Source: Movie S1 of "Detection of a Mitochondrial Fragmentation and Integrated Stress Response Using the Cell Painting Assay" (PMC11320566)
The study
The authors stain human U-2OS bone osteosarcoma cells with several dyes, measure how small molecules change cell appearance, and use these profiles to suggest how the compounds act. They follow up some compounds by filming mitochondria in living cells.

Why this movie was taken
It is the solvent control (0.5% DMSO, no test compound) for matching movies of compound-treated cells. One day before treatment, cells were given CellLight Mitochondria-GFP BacMam 2.0, which labels mitochondria with GFP (green). Brightness may differ between cells because each takes up and expresses the label to its own degree. Live confocal imaging at 37 °C and 5% CO2; single panel. The printed clock runs from 00:00 to 24:00 (read as hours:minutes); 289 frames, so about 5 min apart if evenly spaced. No scale bar is visible in the frames supplied. The tilted black borders late in the movie are probably from image alignment (not stated).

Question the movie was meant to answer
What do the shape and arrangement of the mitochondria look like in solvent-treated cells, and do they change over 24 h?

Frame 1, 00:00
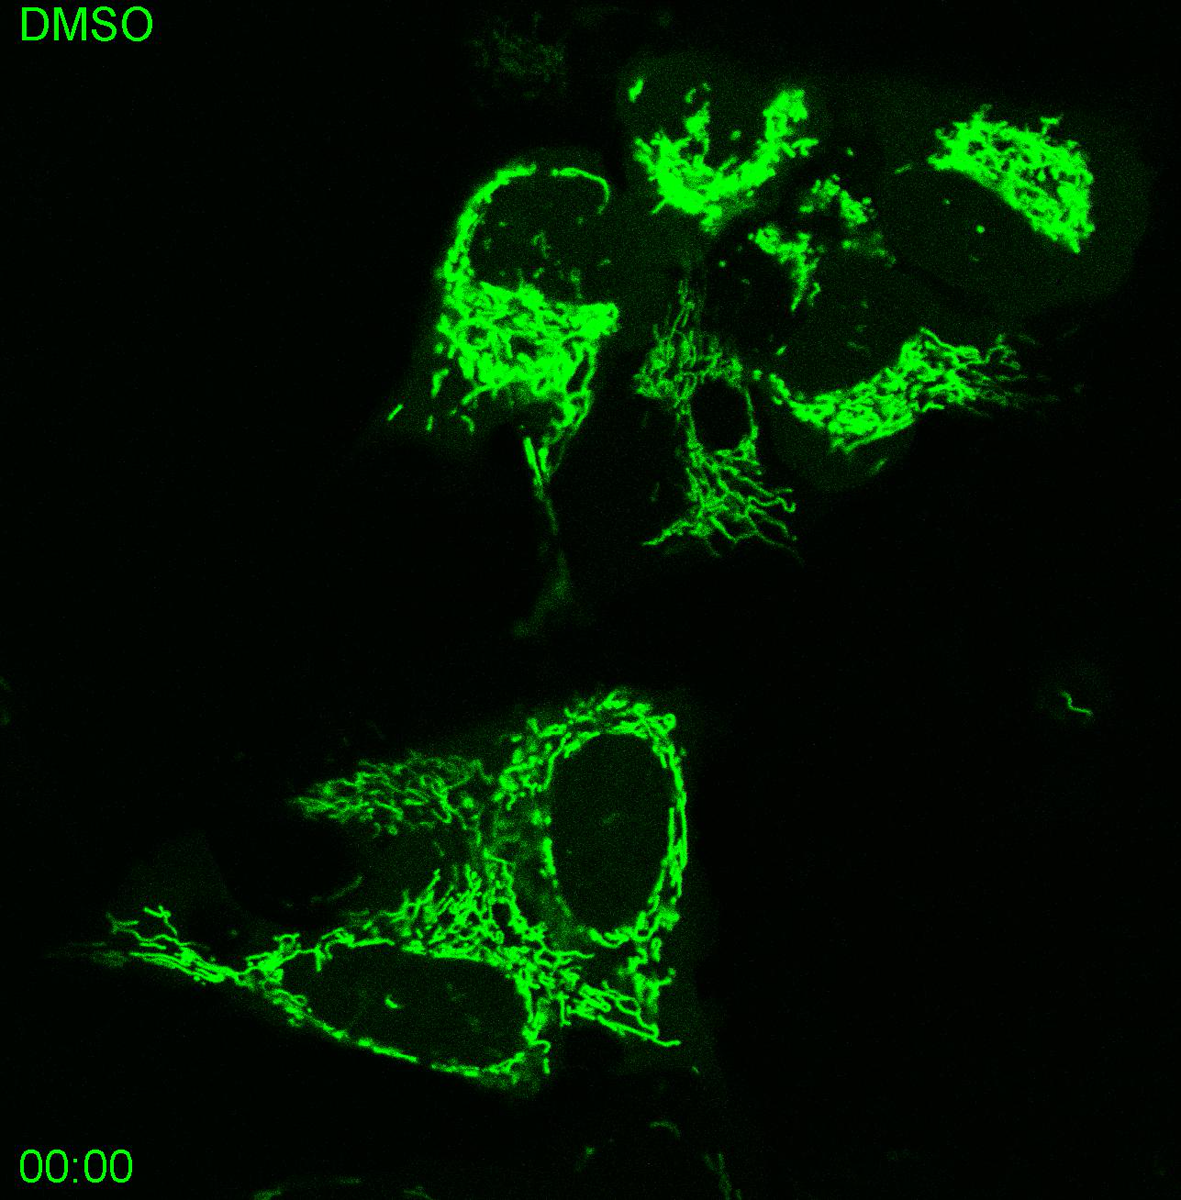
These are U-2OS osteosarcoma cells, whose mitochondria form a dynamic network: tubules join through mitofusins and OPA1, divide through DRP1, and travel along microtubules on kinesin and dynein. Mitochondria-GFP carries a pyruvate dehydrogenase leader sequence that directs it into the matrix, so it reports organelle shape and position rather than respiration itself. The experiment asks whether 0.5% DMSO alone leaves that network intact for 24 h, the baseline against which fragmentation, clumping or collapse under compounds can be judged.

At the start the networks look largely healthy, with fusion probably keeping pace with fission: most cells hold long, thin, often curved tubules. In the lower group, mitochondria encircle two large oval nuclei, which exclude the label, and extend into tapering cell processes, probably along microtubules. Several upper cells instead pack their mitochondria to one side of the nucleus, perhaps around the microtubule-organising centre, and one sends a few down a narrow process. Shorter pieces and clumps also occur, but a single optical section cuts tubules short, and saturated signal hides detail in the strongest expressers. The faint haze in cytoplasm and nuclei is probably GFP that was not imported, so cells already differ before any time has passed.

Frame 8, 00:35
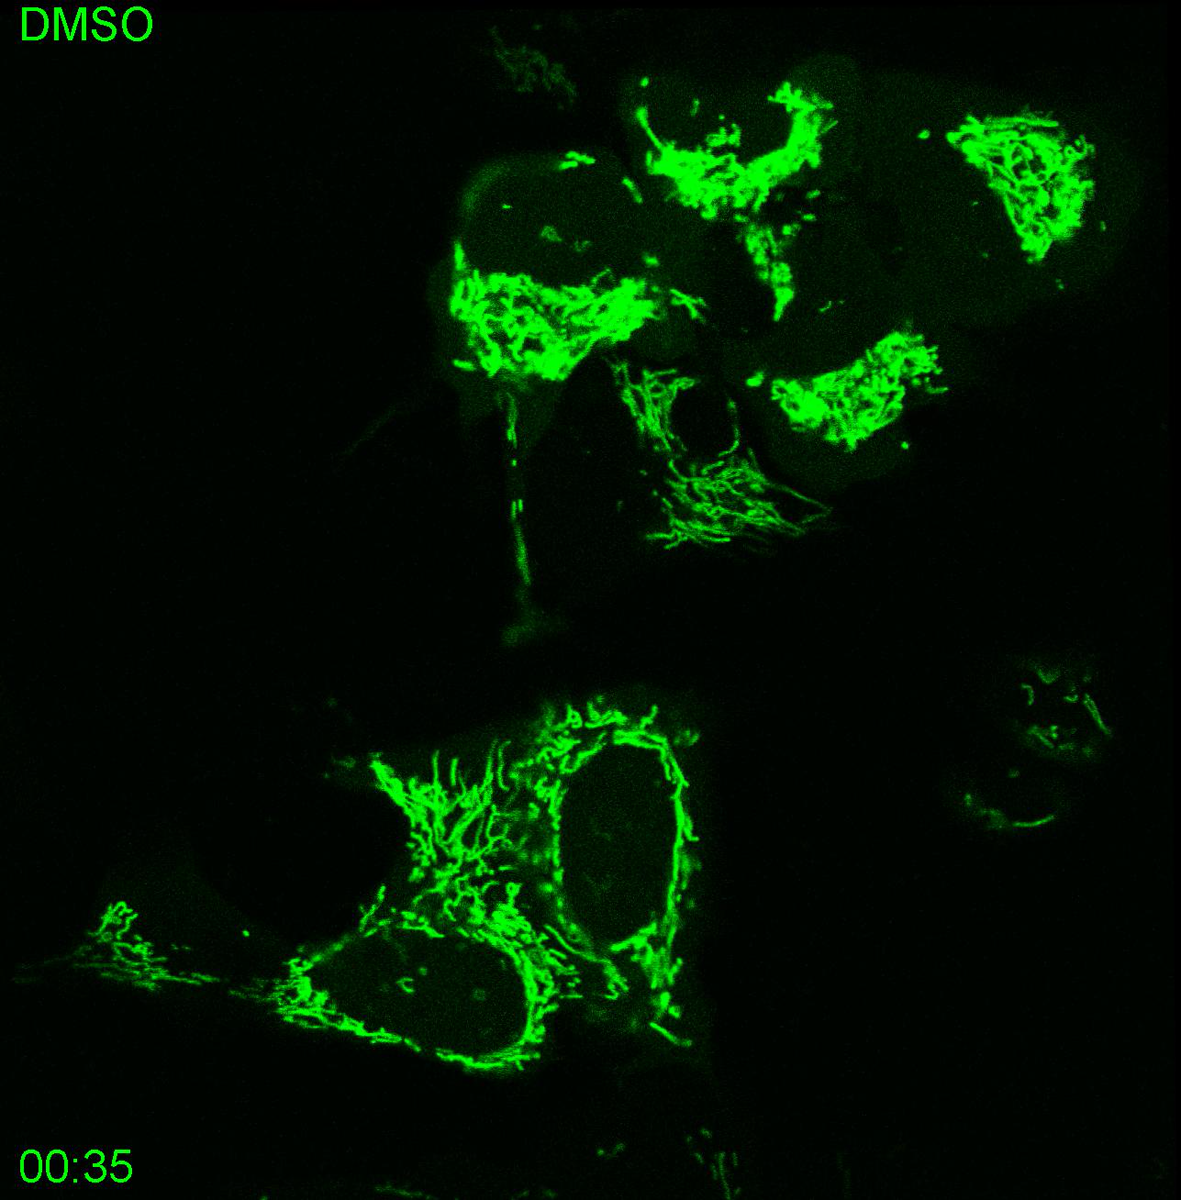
The cells are rearranging their mitochondria within half an hour while keeping them tubular, as expected if microtubule motors and changes in cell shape move an otherwise intact network. The dim central cell sends long tubules up past a small round clear space by 00:10, draws them back by 00:20, then fans others out on the opposite side. That space is only about half as wide as the neighbouring nuclei, so it could be a vacuole or a small nuclear lobe rather than the nucleus. Its right-hand neighbour gathers a trailing spray of tubules into a compact mass, probably as that edge retracts. In the upper left cell, the mass extends toward the central cell, and rods line up in its narrow process, probably along microtubules. Its perinuclear arc breaks into pieces, but a blurred remnant suggests it partly left the focal plane, so this is not clear evidence of fission.

In the lower group, mitochondria thin out along the left-hand process but remain clustered near its end. Two small rounded cells at far right come into focus side by side from 00:20, each holding curved tubules by 00:35, perhaps as they settle onto the substrate. There is no general fragmentation.

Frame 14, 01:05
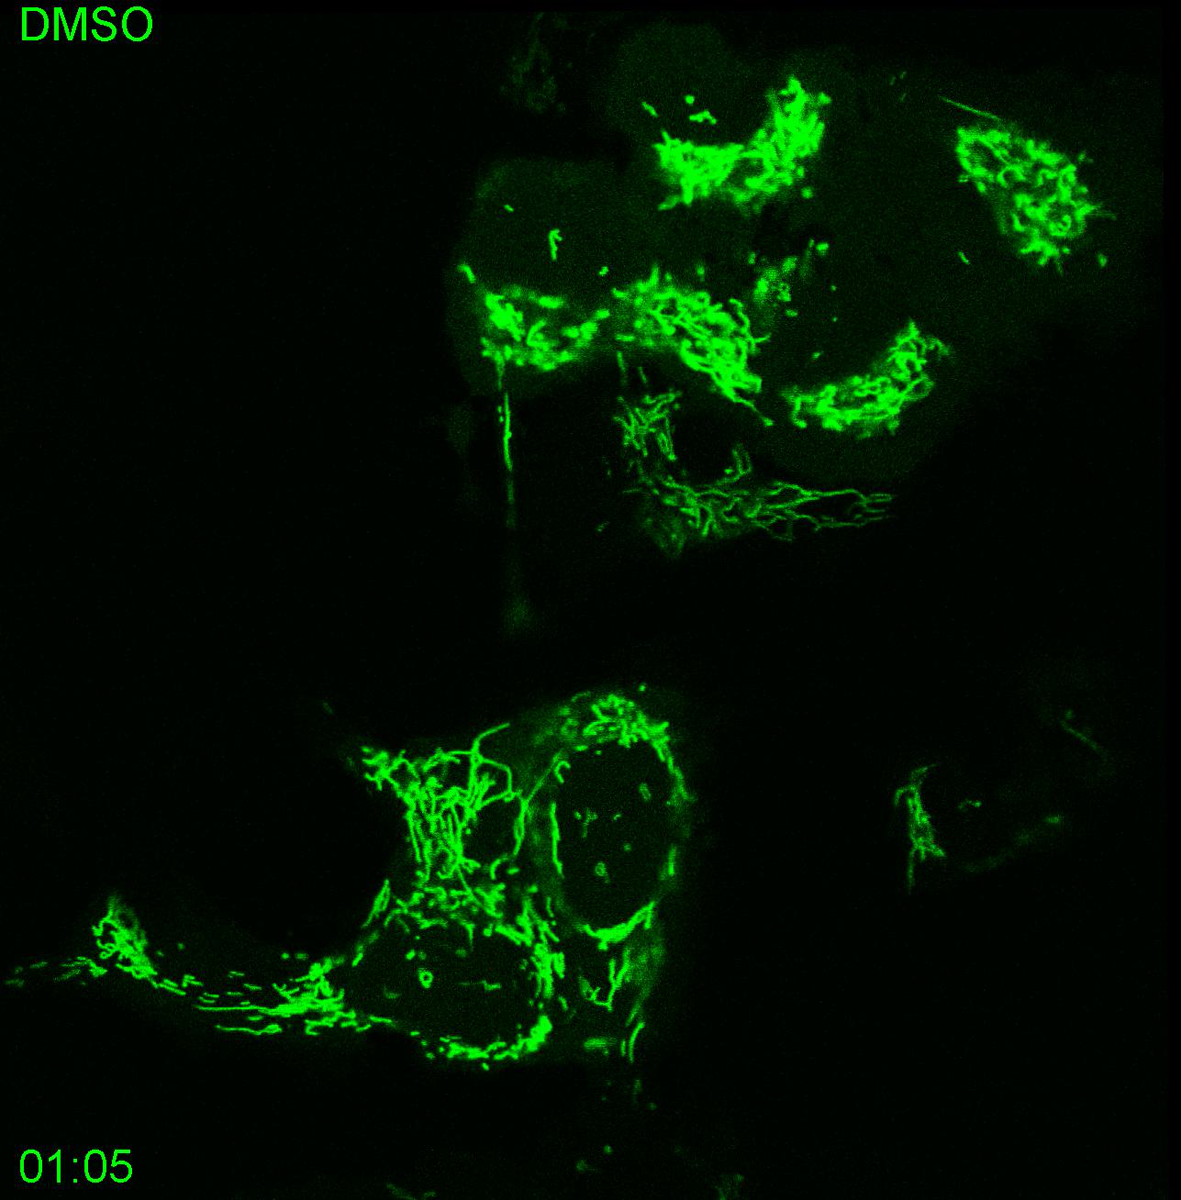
The cells are redistributing mitochondria between body and processes while keeping a largely tubular network, which points to continued microtubule-based transport and cell-shape change under DMSO. In the upper left cell, tubules fan out from the mass toward its right-hand neighbours from 00:40. By 01:05 much of the mass lies on that side, leaving a sparser cluster where it began, so the pool has shifted rather than simply spread. The central cell directs long, nearly parallel tubules into a lengthening extension from about 00:55, probably along microtubules in an advancing protrusion.

In the lower group, aligned rods repopulate the left-hand process that had thinned earlier, showing that the depletion was reversible. Long, looping tubules persist between the two nuclei, arguing against general fission. The perinuclear rings become patchier as short pieces appear over the nuclei. A change in focal height or nuclear shape could expose mitochondria above or below them, so these pieces are weak evidence of fragmentation.

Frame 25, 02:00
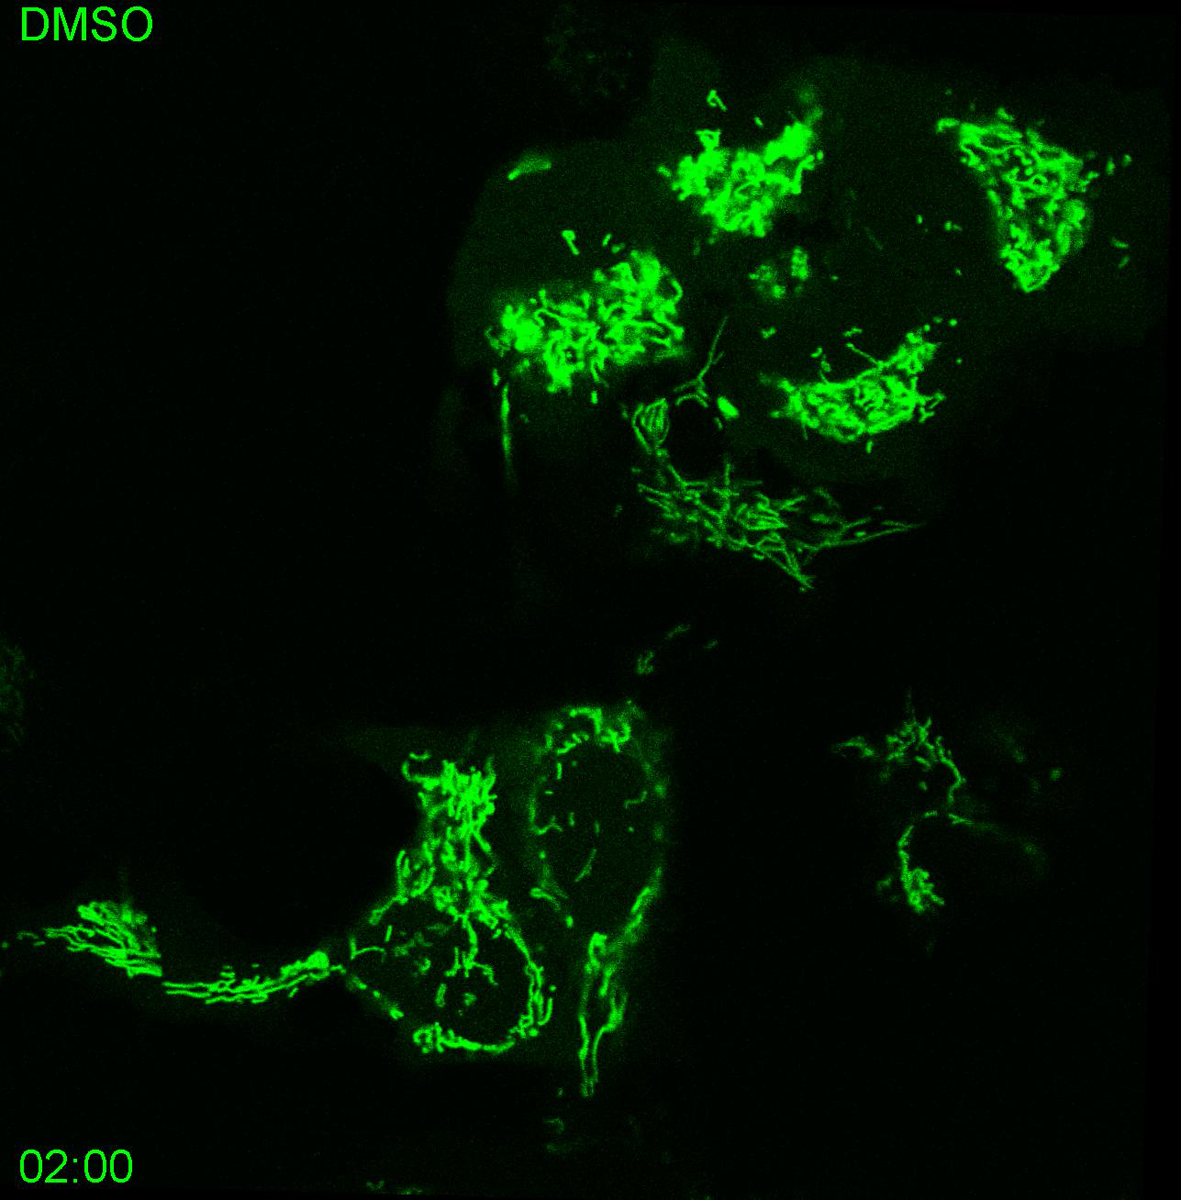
The upper left cell pushes mitochondria into a transient protrusion and then pulls them back, so the pool shift noted at 01:05 was a temporary excursion. By 01:15 its tubules align into a tapering tongue between the central cell and the right-hand neighbour. The tongue narrows by 01:40, and by 01:50 most of it has withdrawn into the main mass, leaving a short bright piece stranded beside the central cell's clear space. Retraction of the cell edge probably carried the organelles back, perhaps with dynein's help. The central cell then sends a forked group of thin tubules toward the vacated space, while its opposite fan stays long and branched.

In the lower group, the left-hand process thins in the middle around 01:25–01:50, then refills with long parallel tubules by 02:00. The right-hand cell's perinuclear ring becomes sparser as tubules line up in its tail. The lower of the two far-right cells loses its rounded outline and spreads thin, branched tubules, while the upper one blurs out of focus. Redistribution is still outpacing any lasting change in mitochondrial form.

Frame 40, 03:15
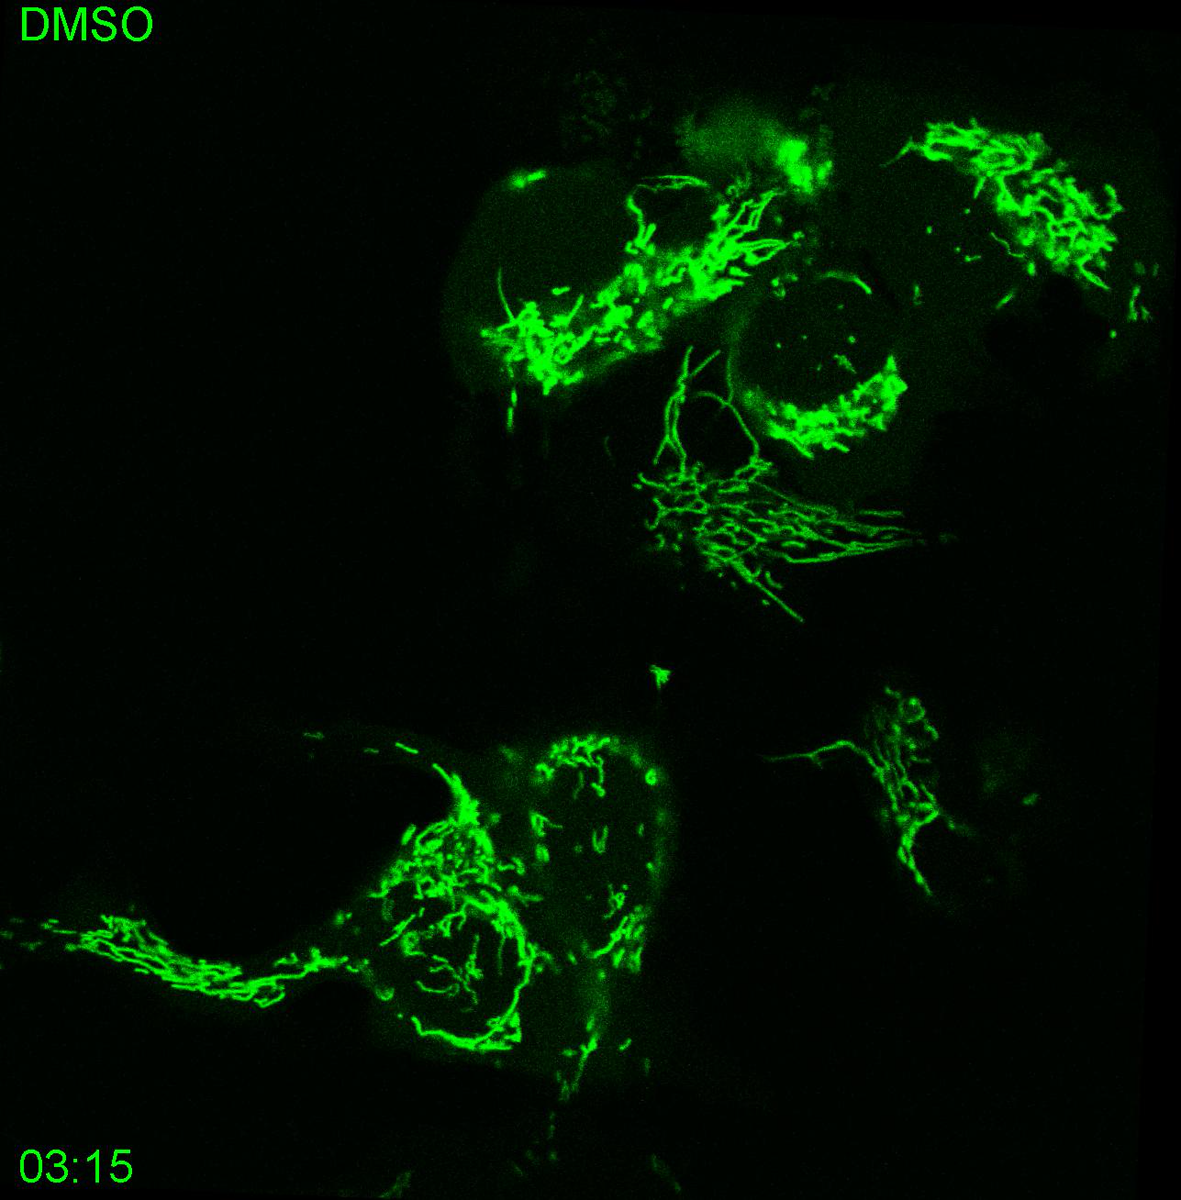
The cells keep reshaping an intact network, now wrapping mitochondria around nuclei and sending them into protrusions. The central cell surrounds its small clear space with thin tubules by 02:40, then aligns its opposite fan into long parallel strands, probably along microtubules. Its right-hand neighbour extends arms from its mitochondrial crescent, first up one side of the nucleus at 02:40, then the other by 03:00. By 03:15 these have mostly faded, leaving a detached arc above.

From 02:50 the upper left cell again extends its mass, this time toward the top cell, where tubules splay out by 03:15. The top cell's mitochondria blur from 02:40 while its neighbours stay sharp, so that cell probably lifted or thickened locally; the haze cannot be read as fragmentation.

In the lower group, the left-hand process stays filled with tubules, and rods enter a second, thin process above it. The right-hand cell's ring and tail become sparse and patchy, which could reflect fission or focal height. Long tubules elsewhere still argue against general fragmentation under DMSO.

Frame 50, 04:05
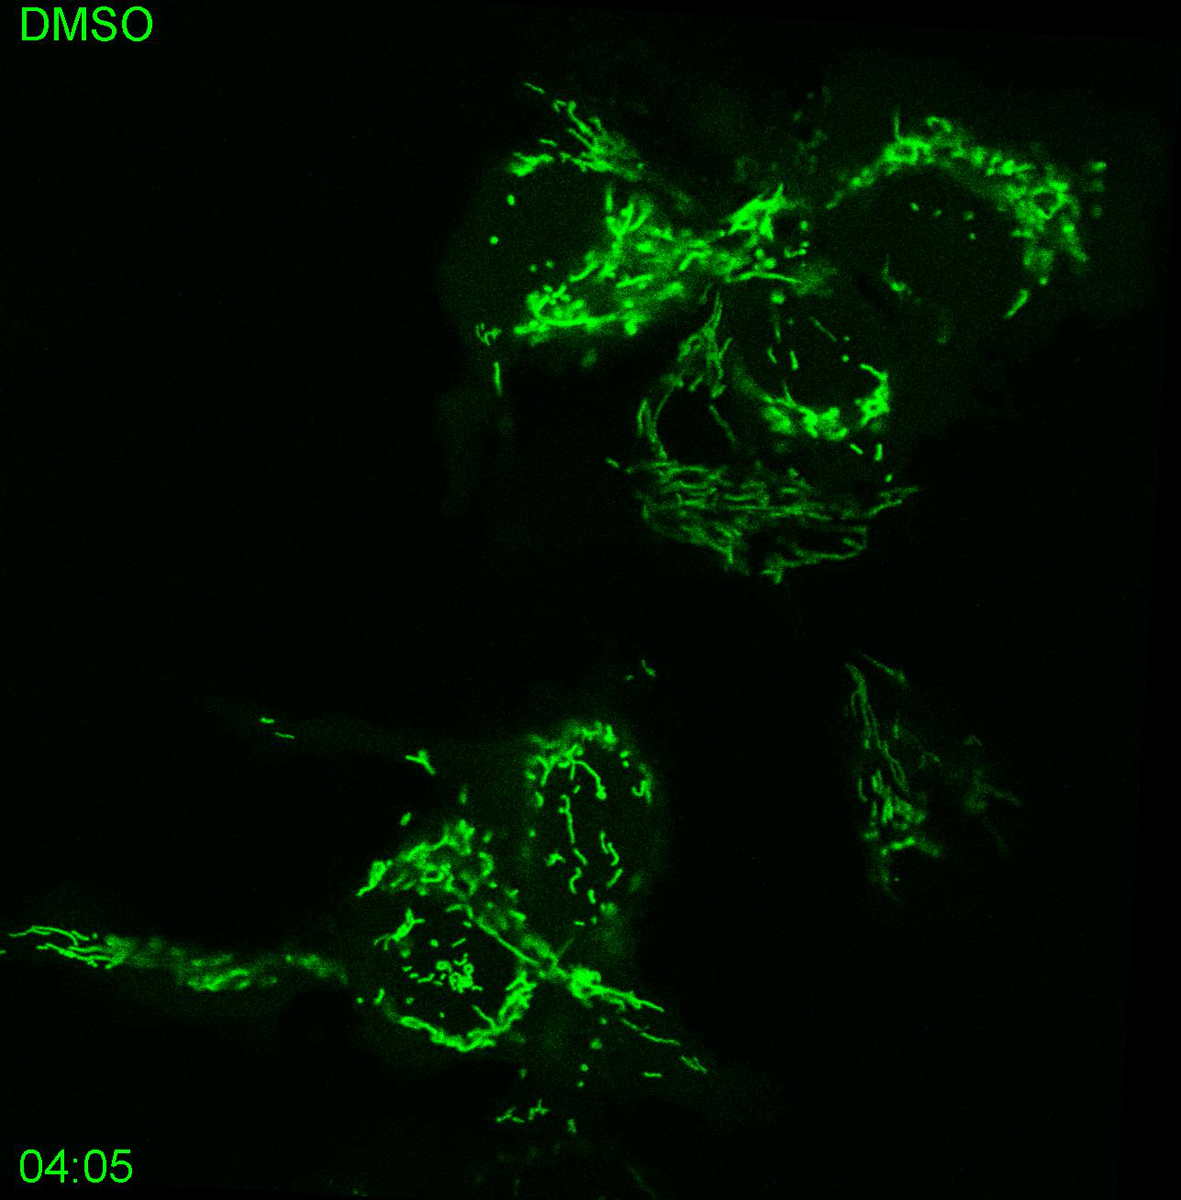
The cells are changing which parts of the cytoplasm hold mitochondria, probably as edges advance and retract along with their microtubules. The top cell loses nearly all its mitochondria from the focal plane by 03:45, so the lifting suggested at 03:15 went further; it may have rounded up or detached. The upper left cell gains a second cluster across its nucleus, from a few tubules at 03:25 to a splayed spray by 04:05, while its main mass loosens. In the far upper right cell, the compact mass opens into an arc around the nucleus. The central cell loses its pointed strands by 03:30 and aligns its fan into a broad band, as expected if that protrusion retracted, while tubules gather at its opposite tip.

In the lower group, tubules splay from between the nuclei at 03:30 and become straight, aligned rods by 03:55, as the former downward tail empties; this suggests a newly favoured protrusion.

Short pieces and small loops over the lower nuclei could be fission products or tubules cut by the optical section. Longer curved tubules over the right-hand nucleus at 04:05 argue against progressive fragmentation there.

